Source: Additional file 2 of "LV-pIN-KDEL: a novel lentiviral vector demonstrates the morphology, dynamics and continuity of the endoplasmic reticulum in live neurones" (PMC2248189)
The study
The authors build a lentiviral vector, LV-pIN-KDEL, that makes cells produce a GFP carrying a signal peptide and a KDEL retrieval motif, so that it is held in the lumen of the endoplasmic reticulum (ER). They test it in cell lines, neurones and glia, and use it to image the ER in living cells.

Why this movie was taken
It is the live-imaging example for glia. A single rat astrocyte in dissociated culture (hippocampal, according to the caption) was transduced with LV-pIN-KDEL and imaged 48–72 h later. Green is the GFP reporter in the ER; there is no second marker and no drug treatment or bleaching is described. Single panel, 15 frames, 256 by 256 pixels, no printed clock or scale bar. The frame interval is uncertain: the figure legend says 2 frames per minute, the movie caption says 2 frames per second. Whether each frame is a single plane or a projection is not stated.

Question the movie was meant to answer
What does the ER look like in a living astrocyte, and does its shape or distribution differ between frames, and if so where?

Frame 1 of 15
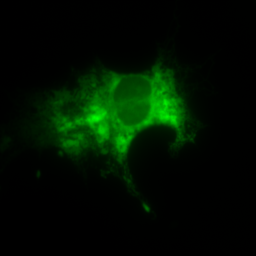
This astrocyte is making a GFP that enters the ER during synthesis through its signal peptide. If the protein escapes to the Golgi, KDEL receptors bind its tail and return it, so the reporter fills the ER lumen, one continuous space comprising the nuclear envelope, sheets and tubules. The ER folds new proteins, makes lipids and stores the calcium that astrocytes release when signalling. In other cells, motors and growing microtubules pull its tubules out while membrane fusion joins them into a network; the series asks whether such remodelling shows here.

The ER now looks intact and extended. Reporter is densest around the nucleus, in patches that may be sheets, tubules crowded too tightly to separate (PMC6314542) or simply thicker cytoplasm. Where the cell flattens, the ER thins to a mesh, and across the nucleus from the densest patch it opens into very faint single tubules that meet at three-way junctions, with one long strand running far out. ER also runs down a slender process to a bright spot near its tip, perhaps a local swelling of the lumen, with a faint loop just beyond. The nucleus excludes the reporter; its haze is probably ER above and below the focal plane. A brighter band crosses it at a slight waist, suggesting a fold in the envelope or two closely apposed nuclei. The smooth, concave cell margin beside it could be a free edge between adhesions or contact with an unlabelled neighbour. A single frame cannot show movement.

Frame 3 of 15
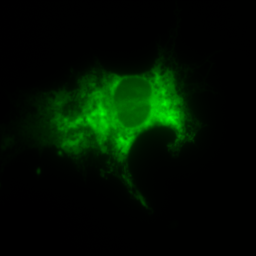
The astrocyte is reshaping its ER locally while keeping the same overall layout: a dense network around the nucleus and a sparse mesh at the edge. Beside the nucleus, two compact reporter-rich patches give way to a more continuous, mottled band, so sheets or crowded tubules are probably shifting and reconnecting, though ER moving through focus could contribute.

The clearest change is in the slender process. Its compact bright spot first stretches along the process, then becomes a dimmer streak reaching back toward the cell body, and the faint loop beyond it, the ER's outermost point there, also draws back. The spot was therefore a temporary accumulation: a swelling may be emptying into connected tubules, or motors may be drawing membrane back along microtubules. The retreat of the end itself favours withdrawal, of the ER or of the whole process. Outside the main network, an isolated reporter-rich spot also creeps toward the cell.

The near end of the nucleus and the concave margin next to it shift outward slightly together, suggesting a small cytoskeletal adjustment. Changes this broad over two intervals fit 30-second spacing more easily than half a second, but do not settle it.

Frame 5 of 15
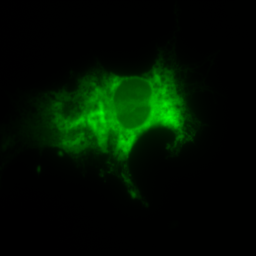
The astrocyte keeps redistributing its ER within a stable overall layout. In the slender process, the reporter-rich streak near the tip draws back toward the cell body, then gathers into a compact spot partway along. Faint reporter persists beyond it, but that outer end is drawing back too. A swelling merely draining away, or a widening travelling through a tubule that stays in place, therefore cannot be the whole story; motors could be pulling membrane back along microtubules, or the process itself could be shortening.

On the flat side across the nucleus, where single tubules can be followed, a connecting tubule lengthens alongside a longer strand until it nearly reaches the strand's tip, leaving a narrow loop between them. This is tubule growth seen directly, though what pulls it is unlabelled.

Beside the nucleus, the ER sharpens into a narrow ridge joined by a crossing branch, while an ER-poor cleft becomes clearer between this region and the patch at the concave margin. Probably sheets are shifting and an organelle or cytoskeletal bundle occupies the cleft, though a focus change could contribute. The band over the nucleus gains a sharper oblique edge, which fits a fold or overlying ER changing shape.

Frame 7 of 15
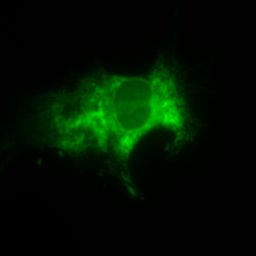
The astrocyte goes on pulling ER back along the slender process: its faint outer end draws toward the cell body over both intervals, at its fastest pace so far, and the spot behind it spreads into a streak. Either ER tubules are retreating along microtubules, by motors or by pulling on shrinking microtubule ends as described elsewhere (PMC7090928), or the process itself is shortening; without a plasma-membrane marker these look alike.

Outside the main network, the isolated reporter-rich spot speeds up toward the cell while its neighbour stays put, which rules out simple drift. It heads straight for a faint, tapered spike of ER on the cell edge, and that spike shortens as the spot approaches. The spot therefore probably travels in a very thin extension, as an ER fragment or a swelling on a tubule too faint to see, carried by motors or by withdrawal of the extension.

At the concave margin, a patch with small gaps condenses into a denser mass, while the ER-poor cleft beside it stays open. The nucleus and this margin again creep outward together, suggesting they are mechanically coupled.

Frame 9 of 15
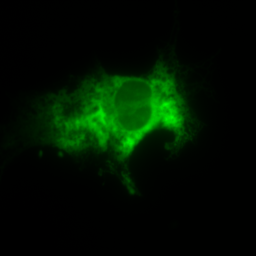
The astrocyte keeps drawing ER inward on the side bearing the slender process, but the retreat within the process is slowing. Its faint outer end creeps back only a little, while the streak behind it shortens into a small spot and then dims. ER may be piling up briefly before spreading into connected tubules, although shortening of the process remains possible. The withdrawal is not cell-wide: across the nucleus, the network of single tubules keeps its reach.

The isolated reporter-rich spot keeps moving the same way over both intervals, at a steady pace, while its neighbour stays put; it now lies close to the cell edge, where the spike it was approaching is gone. Such persistence favours directed transport, or withdrawal of a thin extension, over random jiggling. Across the concave bay, a faint patch becomes a rounded hook, perhaps a tubule bending or joining the adjoining mesh.

Beside the nucleus, the branched ridge becomes blunter, then rearranges into an oblique ridge bordering an ER-poor gap, so these connections are short-lived. Along the concave margin, the dense mass shifts outward and merges into a thicker strip under the nucleus. The nuclear band persists but tilts, which fits a deformable fold or overlying ER.

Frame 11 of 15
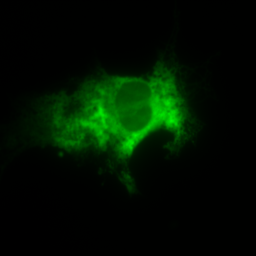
The astrocyte brings its isolated ER spot home. The spot reaches the edge of the cell's ER, where it dims and looks two-lobed, then leaves only a small bump on that edge, while its neighbour persists and the cell as a whole does not bleach. It has probably joined the network and emptied into it, although simple overlap without fusion would look the same.

The cell is also consolidating ER beside its nucleus. On the side facing the bay, separate reporter-rich patches join into a broader dense area reaching the nuclear waist, and a second bright patch appears along the concave margin before blending into the strip there. Sheets or crowded tubules are probably packing together, though a slight focus change could also fill the gaps.

In the slender process, the end fades and creeps back slightly as the narrow strand loosens into a wider mesh, which suits ER spreading sideways after its retreat. Across the bay, the rounded hook holds briefly, then becomes jagged, so that bend or loop was short-lived.

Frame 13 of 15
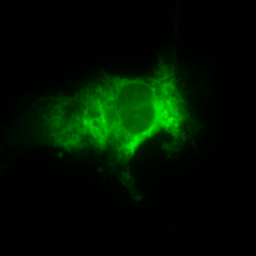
The astrocyte now sends ER back out along the slender process, reversing the retreat. The process's main ER end advances over both intervals and finishes as a small reporter-rich knob, with a very faint thread already running ahead of it, while the mesh behind thins. Motors or growing microtubule tips may be pulling tubules outward, or the process itself may be re-extending. The whole cell body moves the same way, but by only about a third as much, so that alone does not explain it. The earlier withdrawal was part of a back-and-forth, not a lasting collapse.

Across the bay, the jagged ER rounds up again and small mesh openings become clear beside it, which suggests tubules joining into loops. From the outer side of this region a single thin tubule grows outward, another sign of renewed extension. On the nucleus's far side, the crossed ridge opens into two arms around an ER-poor gap, perhaps occupied by an organelle, while the cleft nearer the concave margin partly fills.

The nucleus and concave margin advance into the bay together, about twice as fast as before, so the ER strip between them keeps its thickness. The isolated spot's former neighbour barely moves, arguing against stage drift. Near the base of the process, a speck at the end of a fine thread draws inward.

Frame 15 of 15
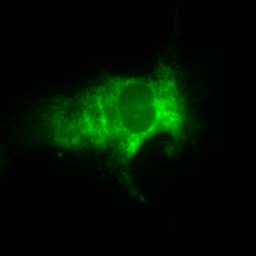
The astrocyte carries its ER further out along the slender process. The rounded knob at the end draws into a tapered streak behind the faint thread, and the strand behind straightens into fine lines. Pulling along microtubules would explain this, although the process itself may be extending. The ER end has regained a little under half of the length it lost.

Across the bay, the mesh openings persist briefly, then close as the ER gathers into a compact patch, so those loops were short-lived too; just outside it, the new thin tubule lengthens further beyond a small loop at its base. On the nucleus's far side, the crossing branch fades, leaving two roughly parallel ridges. The joint advance of nucleus and concave margin stalls. Under the nucleus, the dense strip thins, while the mass at its end opens around small reporter-free holes, probably organelles such as mitochondria or vesicles. The band over the nucleus blurs, so focus may contribute.

Across the series, this astrocyte keeps one overall ER layout, dense near the nucleus and sparse outward, while remodelling it locally: reversibly in the process, by loop turnover across the bay, by tubule growth and relinking in the flat periphery, and by repacking beside the nucleus. The uncertain frame interval leaves the speeds unknown.

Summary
The astrocyte keeps its ER as one layout, dense around the nucleus and thinning to a mesh at the edge, while rebuilding it locally. The reporter, held in the ER by its KDEL tail, shows where that lumen lies. In other cells, motors, growing microtubules and membrane fusion drive such changes (PMC7090928 for the microtubule mechanisms); none of this machinery is labelled here. The 14 intervals span about 7 min at 2 frames per minute, or 7 s at 2 per second.

In the slender process, the bright spot disperses and the ER's outer end draws back from the first interval through frame 11 (5 min or 5 s), fastest in the middle, then regains a little under half of the lost length by frame 15. Across the bay, a hook is clear in frame 9, jagged in frame 11 and replaced by a compact patch in frame 15, while a thin tubule grows out beside it from frame 11. On the flat side across the nucleus, single tubules lengthen, branch and relink without the network losing its reach. Beside the nucleus, patches become a branched ridge by frame 5 and parallel ridges by frame 15. Meanwhile the nucleus and concave margin shift together into the bay, which becomes shallower.

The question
The movie answers it partly. The ER looks like a dense mass around the nucleus, a fine peripheral mesh, a strand in the process and, very faintly, single tubules with three-way junctions in the flat periphery (frame 1). Its overall distribution persists, but its local shape clearly differs: in the process (frames 1, 5, 11 and 15), across the bay (9, 11 and 15), in the flat periphery (1, 5 and 15), beside the nucleus (1, 5 and 15) and along the concave margin (1, 9 and 15). Individual tubules and sheets in the crowded region are not resolved. Without a membrane marker, ER movement in the process cannot be separated from the process shortening. Focus changes may contribute centrally, and the uncertain interval prevents measured speeds.

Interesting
1. An isolated reporter-rich spot moves toward the cell over more than half a nuclear length, slowly until frame 5 and then about four times faster. It heads for a tapered spike of ER on the cell edge, which disappears before it arrives; it reaches the edge in frame 10 and leaves only a bump in frame 11. It could be an ER fragment or a swelling on an unseen thin tubule, carried by motors or by a withdrawing extension, and it probably joins the network. The movement and arrival are certain, its identity and fusion are not; a membrane label, photobleaching the spot and nocodazole would test this.

2. The nucleus and concave margin advance into the bay together, fastest between frames 11 and 13, then stall, while a faint speck outside the cell stays fixed, so this is not stage drift. The margin moves at least as far as the nucleus, so the nucleus is not simply closing on a fixed edge. The fast step coincides with ER re-extending in the process. The cytoskeleton may couple them as the cell spreads; I am confident of the shift, not its cause, and actin and microtubule labels with myosin inhibition would test it. If the nucleus is about 15 µm long (a guess), it moved 2–3 µm, plausible in 7 min but very fast for 7 s. The companion astrocyte movie, labelled 2 frames per second, changes far less between frames, which also hints at the slower rate here, though that cell is a different shape and appears less magnified.

3. The band across the nucleus tilts and blurs. It may be an envelope fold, overlying ER or a boundary between two nuclei. I am unsure; z-stacks with lamin and DNA labels would distinguish these.

